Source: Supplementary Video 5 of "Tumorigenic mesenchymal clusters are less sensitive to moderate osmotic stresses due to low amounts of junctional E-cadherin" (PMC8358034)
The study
The authors film small clusters of non-tumorigenic or tumorigenic cells in culture, first in normal (isotonic) medium and then with polyethylene glycol (PEG 300) added to raise the osmotic pressure, and track how the cells move. They also examine cell volume, stiffness and cell-cell adhesion.

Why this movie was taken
It shows MDA-MB-231 cells, a tumorigenic mesenchymal human breast line, with no PEG or other treatment; a companion movie shows this line with 2.5% PEG. The cells are on glass, which the text says is coated with fibronectin. Nuclei are labelled live with the DNA stain SiR-DNA (grey to white) and imaged on a confocal microscope with a 20x lens. The coloured boxes and dotted lines are not fluorescence: they appear to be the tracking software's marks for individual nuclei and their trajectories, and dots are already drawn in the first frame. Single panel; 96 frames covering 8 h in total (about 5 min per frame if evenly spaced). No clock or scale bar is visible.

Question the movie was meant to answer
How do the cells of an MDA-MB-231 cluster move over 8 h in normal medium, in what directions and how far?

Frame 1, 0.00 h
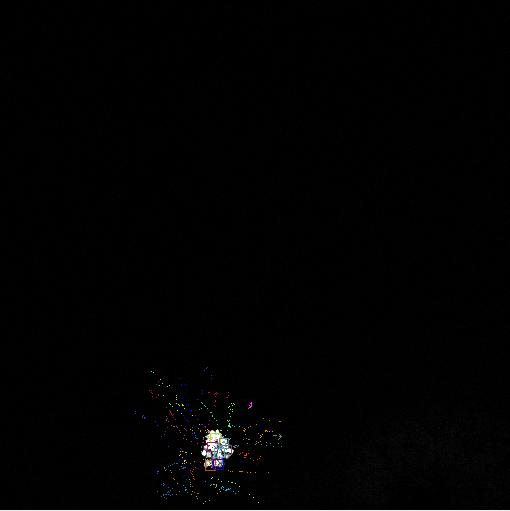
These MDA-MB-231 cells start as one compact cluster, their SiR-DNA-stained nuclei packed so closely that many touch or overlap, with no nuclei clearly visible on the surrounding glass. Only DNA is labelled, so cell bodies, protrusions and junctions are unseen; nuclear position stands in for cell position, and the crowding may mean rounded or partly stacked cells.

From other work, this mesenchymal line has little or no E-cadherin, so its cells hold one another weakly. They grip fibronectin through integrins, push the front forward by Rac- and Arp2/3-driven actin polymerisation, and retract the rear by myosin contraction. Cells at the edge have free substrate on one side and neighbours on the other, and contact inhibition of locomotion could bias them outward.

With no PEG drawing water from the cells, the movie sets the baseline: does the cluster travel as a unit, or do its cells leave separately, and how far? The cluster is still intact, but the tracking dots already radiate on all sides to roughly two or three cluster widths. If these are complete precomputed tracks, they predict scattering in many directions rather than collective travel; the nuclei themselves have yet to show it.

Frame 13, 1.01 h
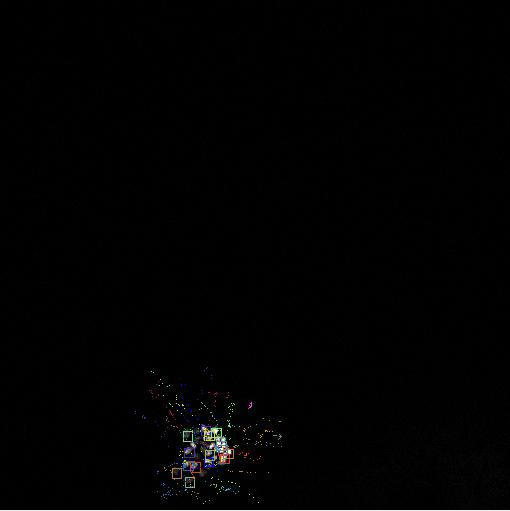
The cluster is coming apart cell by cell, beginning on one flank. Its nuclei stay packed for about the first 20 min. A single faint nucleus then emerges at that flank and is clear of the mass by 0.51 h. Dispersal speeds up after 0.67 h: more nuclei separate on the same side, gaps open inside the cluster, and the farthest is now roughly one cluster width out. The opposite flank remains crowded and has barely advanced, so the scattering is real but still lopsided, not yet radial.

The lag probably reflects cells gripping fibronectin and building traction until it exceeds their weak mutual adhesion; each departure would then free substrate-facing edge for the next cell. Departing nuclei are dimmer, as expected if cells descend from a stacked mound and flatten, thinning the DNA in the light path, though a focus change could contribute. Simple spreading of a mound could explain the loosening, but less readily the isolated early leavers.

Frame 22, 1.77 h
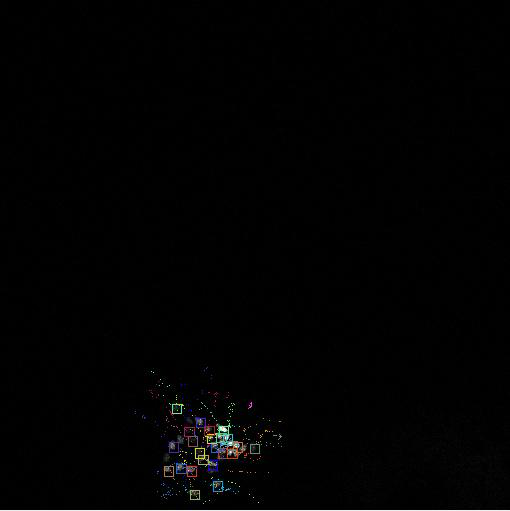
The cluster is now dispersing on more sides, with each cell moving at its own pace. One nucleus on the flank that opened first heads steadily outward, gaining roughly three nuclear diameters. Several early leavers nearby barely advance, and another pair edges away on an adjacent side. Such unequal movement fits cells that polarise and turn over their adhesions independently, and argues against passive mound spreading as the whole explanation.

The lagging flank stays packed until about 1.5 h, then a dim nucleus separates there by 1.68 h and moves farther out by 1.77 h, away from the first leavers. The dispersal is therefore becoming more radial, as the dots predicted. Between the flanks, nuclei spread apart and dim, leaving a smaller, bright core.

Contact inhibition could drive the outward bias, and the stalled cells may be repolarising, but without an actin or membrane label both are guesses. More boxes probably reflect nuclei becoming resolvable; no division is evident.

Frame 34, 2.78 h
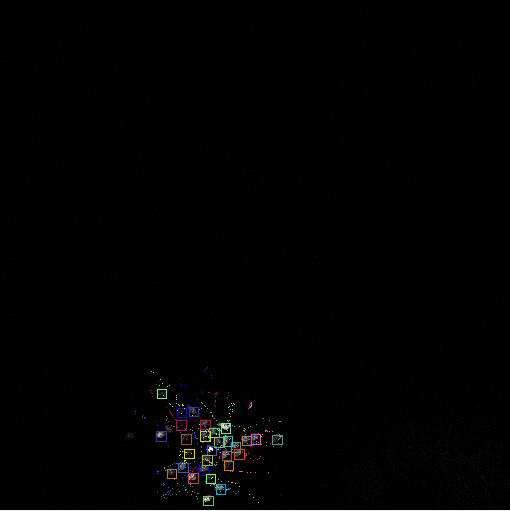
The cluster has become a loose population of individually migrating cells, and its formerly crowded flank now opens too, with most nuclei there separately resolvable. The lead cell on that flank advances about two to three nuclear diameters, mostly before 2.4 h, then slows. On the first-opened side, a faint unboxed nucleus travels farther, roughly four to five diameters, so the displayed tracks miss one of the fastest cells.

Not every cell heads outward. One peripheral nucleus drifts out, then turns back by about a diameter, and another slides sideways along the edge. Crowding or contact inhibition may still bias escape, but freed cells probably reset their Rac-driven fronts and steer independently.

Near the centre, one nucleus becomes small and intensely bright between 2.61 and 2.78 h. This suggests chromatin condensation, as in mitotic entry or apoptosis; separating daughters or fragments would decide between them, and neither is visible yet.

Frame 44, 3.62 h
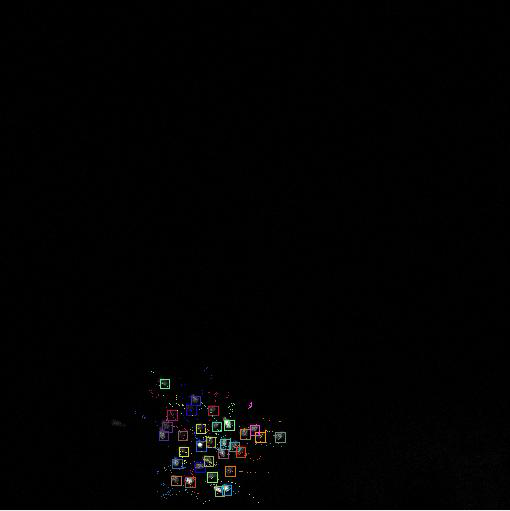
The cells are now dispersing as individuals on a third side, between the first-opened and late-opening flanks, where several nuclei advance about one to two nuclear diameters. The lead cell of the late flank barely moves. The fast untracked cell gains about three diameters by 3.20 h, then falls back roughly one, and a peripheral cell on another side turns inward to meet its neighbour by 3.62 h. Such reversals and re-encounters suggest that outward bias fades once a cell has space, and that steering then depends mostly on its own polarity.

The condensed central nucleus stays single, rounds up and remains intensely bright for about an hour. This now favours pyknosis in a dying cell, though prolonged mitosis is possible without fragments or daughters to decide. A newly boxed nucleus beside a tracked one on the late flank could be a daughter, but no chromosome separation is visible, so an overlapping neighbour becoming resolvable is likelier.

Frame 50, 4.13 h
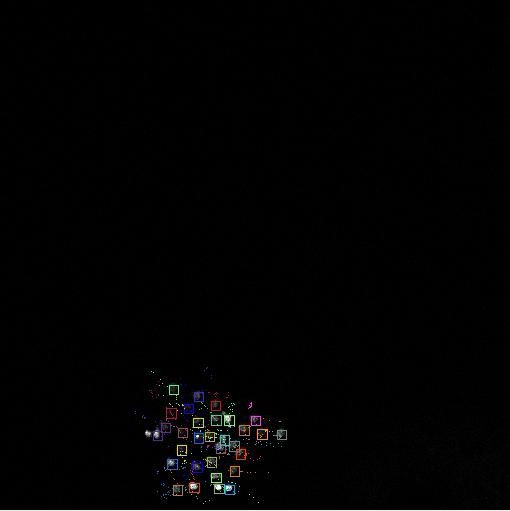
The population is no longer simply spreading: its farthest cell returns while others continue outward. The fast untracked cell barely moves until about 3.8 h, its nucleus slender, then travels three to four nuclear diameters inward, mostly within 15 min after 3.87 h. Its nucleus becomes compact and bright as it nears the outermost tracked cell on the first-opened flank, which edges outward and brightens too. That speed suggests elastic recoil: the leading adhesions probably failed, and myosin tension along a trailing process or a link to that neighbour pulled the cell back and rounded it. Active repolarisation is possible, and a focus change could add brightness.

Another peripheral cell also drifts back about one diameter, while cells on the third side move outward by a similar amount and the late flank's lead cell stays nearly still.

The condensed central nucleus shrinks to a small bright spot beside dimmer DNA, with no daughter pair, strengthening the case for pyknosis.

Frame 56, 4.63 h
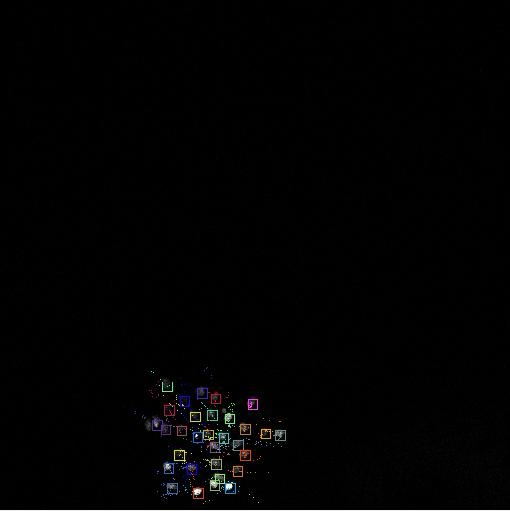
The population now changes more by short, episodic runs than by expansion. One edge cell between the late flank and an adjacent side runs about two nuclear diameters, mostly within 15 min, then nearly stops, while the late flank's lead cell stays put. Such bursts suggest that a polarised front forms and then stalls or loses its grip. Another peripheral cell moves outward by less than a diameter and partly returns; its track label changes midway, so a single track may not capture its whole path.

The returned untracked cell and its neighbour shift about one diameter in the same direction, still side by side, as their nuclei dim and broaden. That fits both cells re-spreading after rounding, and perhaps a shared link, though a focus change could also dim them.

Elsewhere, two bright touching nuclei part slightly as one dims and approaches another neighbour, so contacts remain temporary. An edge nucleus nearby becomes compact and brighter, possibly through rounding or early condensation. The central condensed nucleus stays a single bright spot, consistent with pyknosis.

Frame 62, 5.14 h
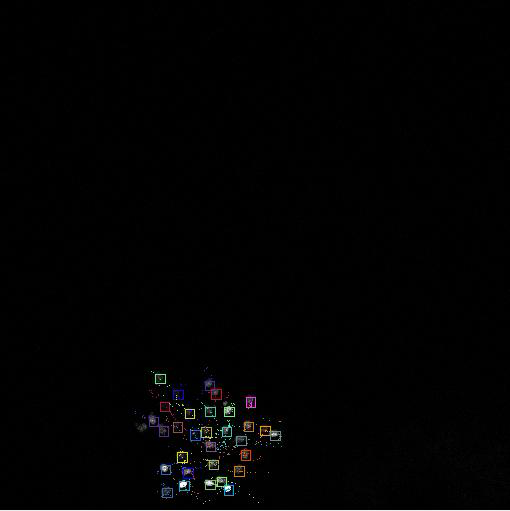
The cells keep moving in different directions, with no common heading. Next to the first-opened flank, several edge cells advance outward by up to about one nuclear diameter. On another edge, a very bright nucleus travels one to two diameters inward and sideways toward a neighbour. Its tracking label changes on the way, splitting one path. Its movement without division suggests a rounded, loosely attached but motile cell rather than mitosis, though brightness alone cannot show shape. The late flank's lead cell slips back about half a diameter toward its follower, perhaps by losing front adhesion.

The untracked cell briefly draws in and its nucleus becomes compact near 4.9 h, then it moves outward again as the nucleus broadens. The gap to its companion widens, weakening the idea of a lasting link and favouring repeated retraction and re-spreading.

The central condensed spot fades to near background by about 5.0 h. With no daughters visible, this fits breakdown or detachment of a dying cell's chromatin, although drift out of focus could also hide it.

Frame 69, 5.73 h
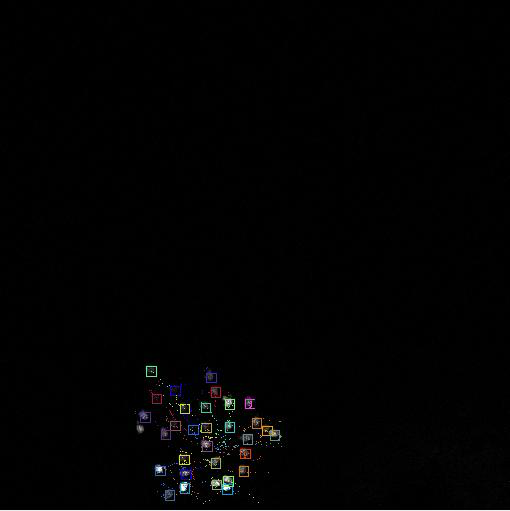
Outward migration continues on separate sides of the population, so the loss of outward bias I suggested earlier is only partial. Beside the first-opened flank, two edge cells advance about one nuclear diameter, while cells behind them follow by roughly half that. Cells on the opposite, late flank move the other way, so stage drift cannot explain it. Mutual repulsion, with more free substrate for the outermost cells, could produce this graded spreading.

On the late flank, the lead cell stays nearly still while a follower gains almost a diameter and closes up behind it. Leading therefore does not guarantee progress; its front may be poorly polarised or its adhesions slow to release.

The untracked cell first shifts toward its companion, then outward, and its nucleus narrows by 5.73 h, extending its cycle of retraction and re-spreading. Its companion moves steadily outward and narrows the gap again.

The very bright nucleus that travelled earlier now barely moves and shows no division. Elsewhere on that edge, a cell moves almost a diameter to come up against a second very bright nucleus, which stays nearly still, while a third bright cell follows close behind.

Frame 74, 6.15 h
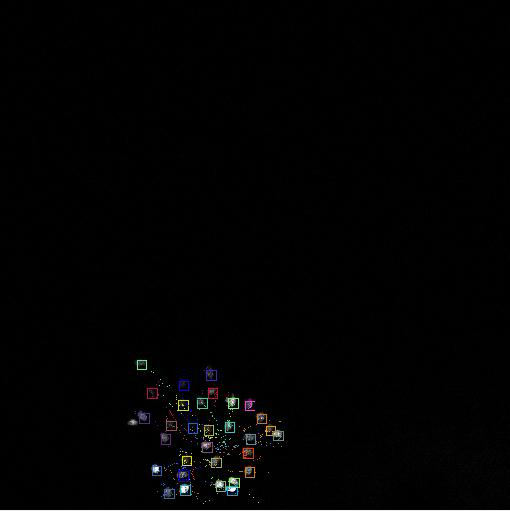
Dispersal continues as short bursts that differ from cell to cell. The outermost tracked cell beside the first-opened flank moves about one nuclear diameter outward, mostly after 5.98 h, while its neighbour gains somewhat less. A nearby cell instead slides sideways, away from that neighbour. Free substrate ahead may favour the outward runs, but each cell's own polarity still appears to set its path.

The untracked cell drifts outward, then turns along the edge after about 5.98 h, ending beside its nearly stationary companion, its nucleus narrow and brighter. The gap first widens and then closes, so repeated retraction remains plausible, perhaps with a transient contact.

On another edge, the three bright cells that came together in the last interval now shift as a group, by about half to three-quarters of a diameter toward the late flank, while the very bright cell that travelled earlier stays almost still. They could be briefly attached, or simply moving outward in parallel, since a separate cell nearby shifts similarly. The late flank's lead cell advances only slightly. No daughter pair appears.

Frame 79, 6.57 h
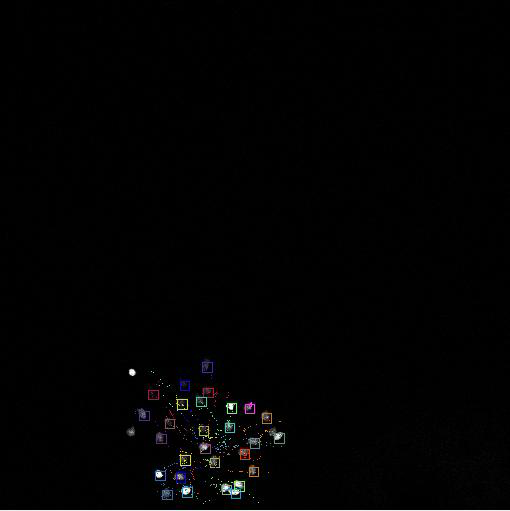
The dispersing edge now shows a complete run-and-retract episode. The outermost tracked cell beside the first-opened flank moves about two nuclear diameters outward by 6.32 h, while its nucleus becomes compact and very bright. It then falls back about one diameter by 6.48 h and stops. It probably outran its front adhesions, rounded up and was pulled back by myosin tension, as I suggested for the untracked cell. Mitotic rounding or condensation in a dying cell is also possible; no daughters or fragments appear. Its box vanishes at 6.23 h, so the track misses this run.

The untracked cell moves the opposite way, sliding about one diameter along the edge as its nucleus dims and broadens, consistent with re-spreading. Its companion stays put, further weakening the idea of a link.

Elsewhere, another edge cell advances under one diameter, mostly after 6.40 h, while an inner neighbour's nucleus shifts inward and brightens. The bright trio again drifts together, by about half to three-quarters of a diameter, making brief attachment more plausible.

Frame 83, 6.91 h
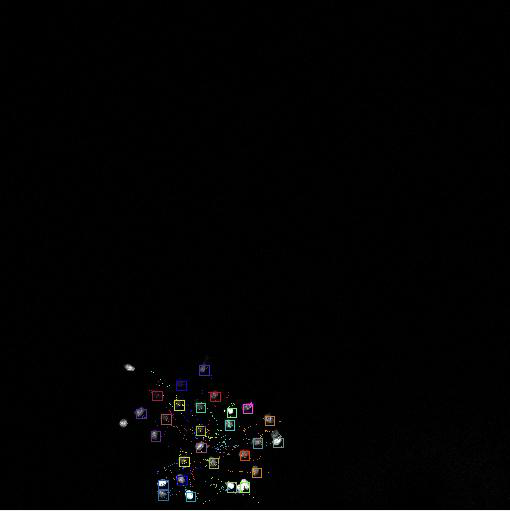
The cell that overran and retracted last interval now appears to be re-spreading: its nucleus stays round and bright at first, then dims, elongates and moves outward by about half a diameter by 6.91 h. That recovery favours rounding after lost adhesion over condensation or death.

The long-untracked cell does the reverse, travelling just over one diameter outward and back along the edge as its nucleus becomes compact and brighter, mostly from 6.74 h. Its companion and two cells behind also edge outward while some late-flank cells shift the other way, so graded spreading persists.

Outward bias is still not universal. On another edge, a bright nucleus moves about one diameter toward a neighbour, which shifts slightly to meet it; once they are almost touching, at about 6.82 h, both nearly stop. Contact may have stalled their fronts.

The bright trio again drifts about half a diameter together. Two of its nuclei overlap and one box disappears, probably because the tracker merges them, not because a cell was lost. No division is evident.

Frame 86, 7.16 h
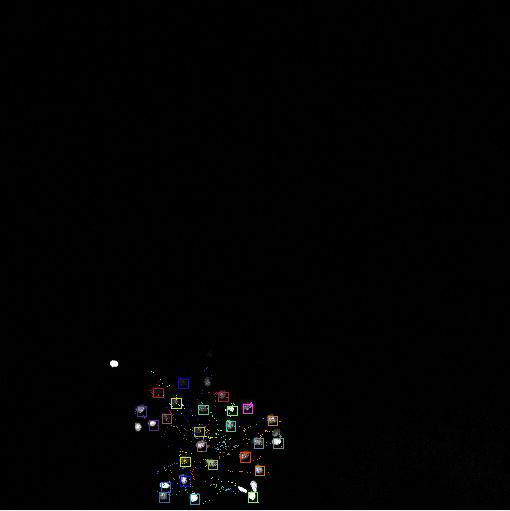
The edge cells still run in opposite directions, so outward escape remains episodic. The cell that overran and retracted sets out again: it barely moves until 6.99 h, jumps about two nuclear diameters outward within one frame by 7.07 h, then stops with a compact, intensely bright nucleus. Its recovery was therefore real. So fast a jump may follow sudden release of its rear, with the cell rounding up afterwards, although early mitosis remains possible.

The long-untracked cell instead reverses inward by nearly two diameters, toward a cell that brightens and moves outward to meet it. With its companion almost still, the three end close together, perhaps by chance re-encounter. Another edge cell also retreats over a diameter and loses its box, leaving a smaller, dimmer piece of DNA farther out. That could be an overlapped, out-of-focus nucleus or a lobe pulled from this one; no chromosome condensation precedes the separation, so division is unlikely.

The bright trio shifts again toward the late flank. Its overlapping pair parts, supporting a tracking merge rather than cell loss. The third follows by about a diameter and becomes rod-shaped at 7.16 h, pointing toward them. Traction could be stretching this nucleus, or it could be an edge-on metaphase plate; one frame cannot decide.

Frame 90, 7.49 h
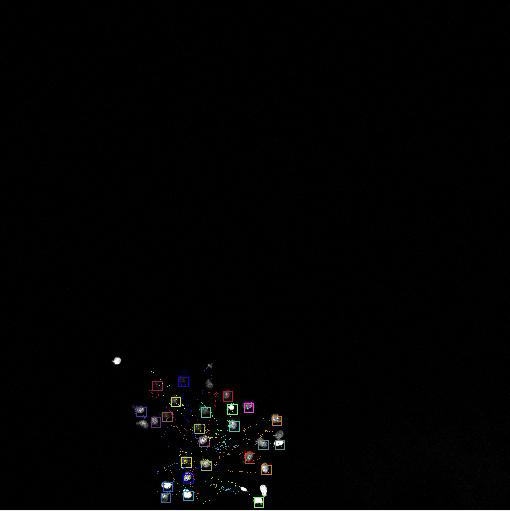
The late flank is now spreading outward in parallel: several of its cells advance a third to two-thirds of a nuclear diameter. An inner cell nearby moves the opposite way, so this is not simply stage drift. The flank's lead cell again gains little.

In the bright trio, two cells run up to about one diameter outward while the third stays behind. Its rod-shaped nucleus is longest at 7.24 h, then shortens without widening, so its bright area falls by nearly half and no daughters appear. A stretched nucleus that relaxed should round out again; this shrinkage fits chromatin condensation in a dying cell better, although a rotating metaphase plate remains possible.

The long-untracked cell and the neighbour it met both dim by 7.24 h. The untracked cell's nucleus then broadens and elongates, as expected if it re-spreads after the encounter. The cells neither merge their paths nor scatter sharply, so contact has no clear lasting effect.

The dim DNA left at the edge drifts farther out, then turns back toward the retreated nucleus from about 7.41 h, hinting at a tether. The outermost, twice-overrun cell barely moves and stays compact and bright, leaving early mitosis open.

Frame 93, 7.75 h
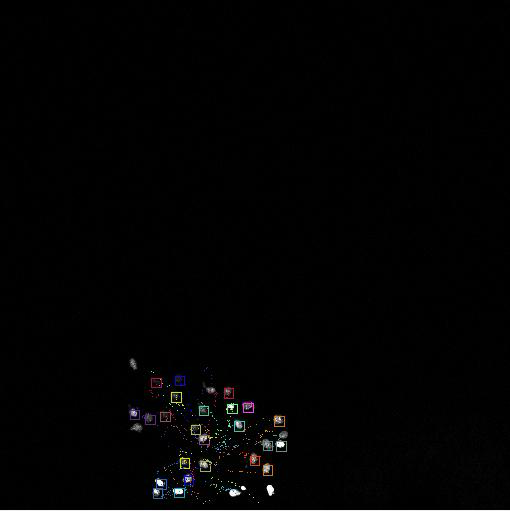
The edge cells again run and retract while the rest of the population creeps outward. The twice-overrun cell is pulled inward by about two nuclear diameters, mostly by 7.58 h, while still bright. Its nucleus then dims and elongates by 7.66 h, without daughters, and the cell starts edging outward again. This second recovery favours lost adhesion followed by re-spreading over the early mitosis I left open, though focus may add to the dimming.

The dim DNA at the edge is drawn inward by about two diameters and lies against the retreated nucleus by 7.66 h. A nuclear lobe recoiling on a tether would do this, but so would a small neighbouring cell pulled back.

The bright trio separates. One of the two runners advances a further half to one diameter, but the other reverses, covering about three diameters to reach the third, which stays still and compact. Any attachment was therefore temporary, and contact inhibition or spontaneous repolarisation could explain the split. The reversing cell leaves its box behind, so the track misses this run.

On both the first-opened and late flanks, several cells advance about half a diameter in opposite directions, including the long-untracked cell and its companion, so dispersal continues without a shared heading.

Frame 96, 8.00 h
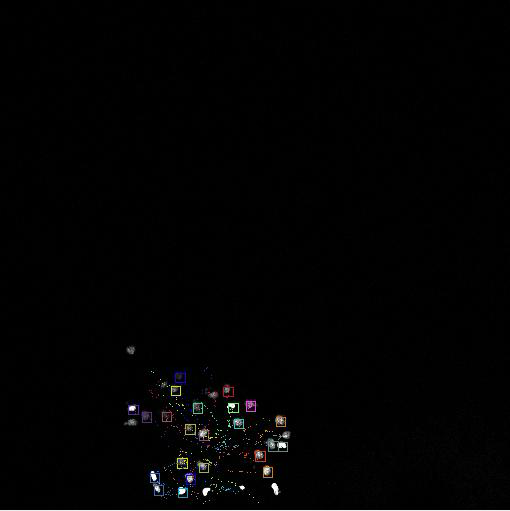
The cells end the movie as a scattered population still moving without a shared heading. The cell that reversed toward the third member of the bright trio passes it and keeps going, travelling about three nuclear diameters along the edge toward another bright cell and speeding up throughout. Persistence beyond contact suggests a newly stabilised front rather than simple recoil. The third stays still, small and intensely bright, possibly a dying cell, while the other runner edges half a diameter away.

The twice-overrun cell advances about one and a half diameters outward, more steadily than in its earlier jumps. Its nucleus stays dim, so adhesion turnover may now keep pace with protrusion. Elsewhere, one edge cell moves almost a diameter away from its neighbour, another turns inward, and a late-flank follower closes on its nearly still leader.

No division is evident. The cluster dispersed cell by cell, through unequal, reversible runs; because the fastest and outermost cells are unboxed, the tracks probably understate its movement.

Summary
MDA-MB-231 cells lack classical cadherins (PMC2656544) and hold one another weakly, so a cluster on fibronectin can come apart as each cell builds its own traction. Here the compact cluster held for about 20 min, then lost single cells from one flank (clear by 0.51 h). The opposite flank began releasing cells near 1.7 h, and by 2.78 h the mass had become separate, individually migrating cells. Outward movement dominated early, probably from contact inhibition, free substrate and crowding, though none was tested. From 3.2 h outward spreading continued but was mixed with reversals, sideways runs and brief encounters. The outermost cell twice advanced, became compact and bright, fell back and broadened again (6.2–7.75 h), suggesting adhesion failure followed by re-spreading. One central nucleus condensed near 2.7 h and faded by 5.0 h without visible daughters, probably a death; an edge nucleus that shrank after 7.2 h to about a quarter of its neighbours' area may be another. At 8 h the cells were scattered and still moving. Actin, junctions and adhesions were unlabelled, so these mechanisms are inferred.

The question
The cells disperse individually and roughly radially, without collective translocation: the population's centre shifts by only about half a cluster width, while the typical cell ends nearly two widths from the original centre. Comparing 0.00, 3.62 and 8.00 h shows this best; 5.73 h shows opposite flanks moving apart, which excludes stage drift as the cause. Most peripheral cells end about one and a half to three cluster widths out, and the farthest about four, beside the first-opened flank. Paths include stalls and reversals, so net distance understates path length.

The movie answers direction clearly but distance only partly: there is no scale bar, early nuclei overlap, and several fast cells lose or lack boxes. The field also ends about two cluster widths from the centre on one side, so spread that way cannot be followed farther and the apparent unevenness is partly a limit of the view. It cannot by itself show PEG's effect.

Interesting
1. Run, rounding and re-spreading in edge cells. One cell completed the cycle twice and another showed parts of it repeatedly. The fastest outward jump covers about two nuclear diameters in one 5-min frame, as fast as the returns, so sudden rear release may drive the run and front failure the return. Moderately confident in the cycle, less in its cause. Test with paxillin and LifeAct imaging, focal stacks, and low-dose blebbistatin.

2. No evident division among roughly 30–35 nuclei in 8 h. If the doubling time were 30–40 h (about 42 h was measured for a stem-like fraction of this line, PMC8247099), several would be expected. SiR-DNA delays or blocks mitotic entry in RPE1 and U2OS cells even below 1 µM (PMC5962532), although missed mitoses or chance are possible here. One dim DNA body separated from an edge nucleus at 6.99 h and returned by 7.66 h, but without prior condensation. Low to moderate confidence. Test with lower dye doses, an H2B reporter and FUCCI.

3. Very bright, compact nuclei become common late, mostly along one edge between the flanks, and some still migrate. They could be rounded, stressed, G2 or dye-rich cells, or simply differently focused. Confident in the pattern, unsure of its meaning. Test with z-stacks, a membrane label, caspase and phospho-histone H3 markers, and a dye-efflux inhibitor.

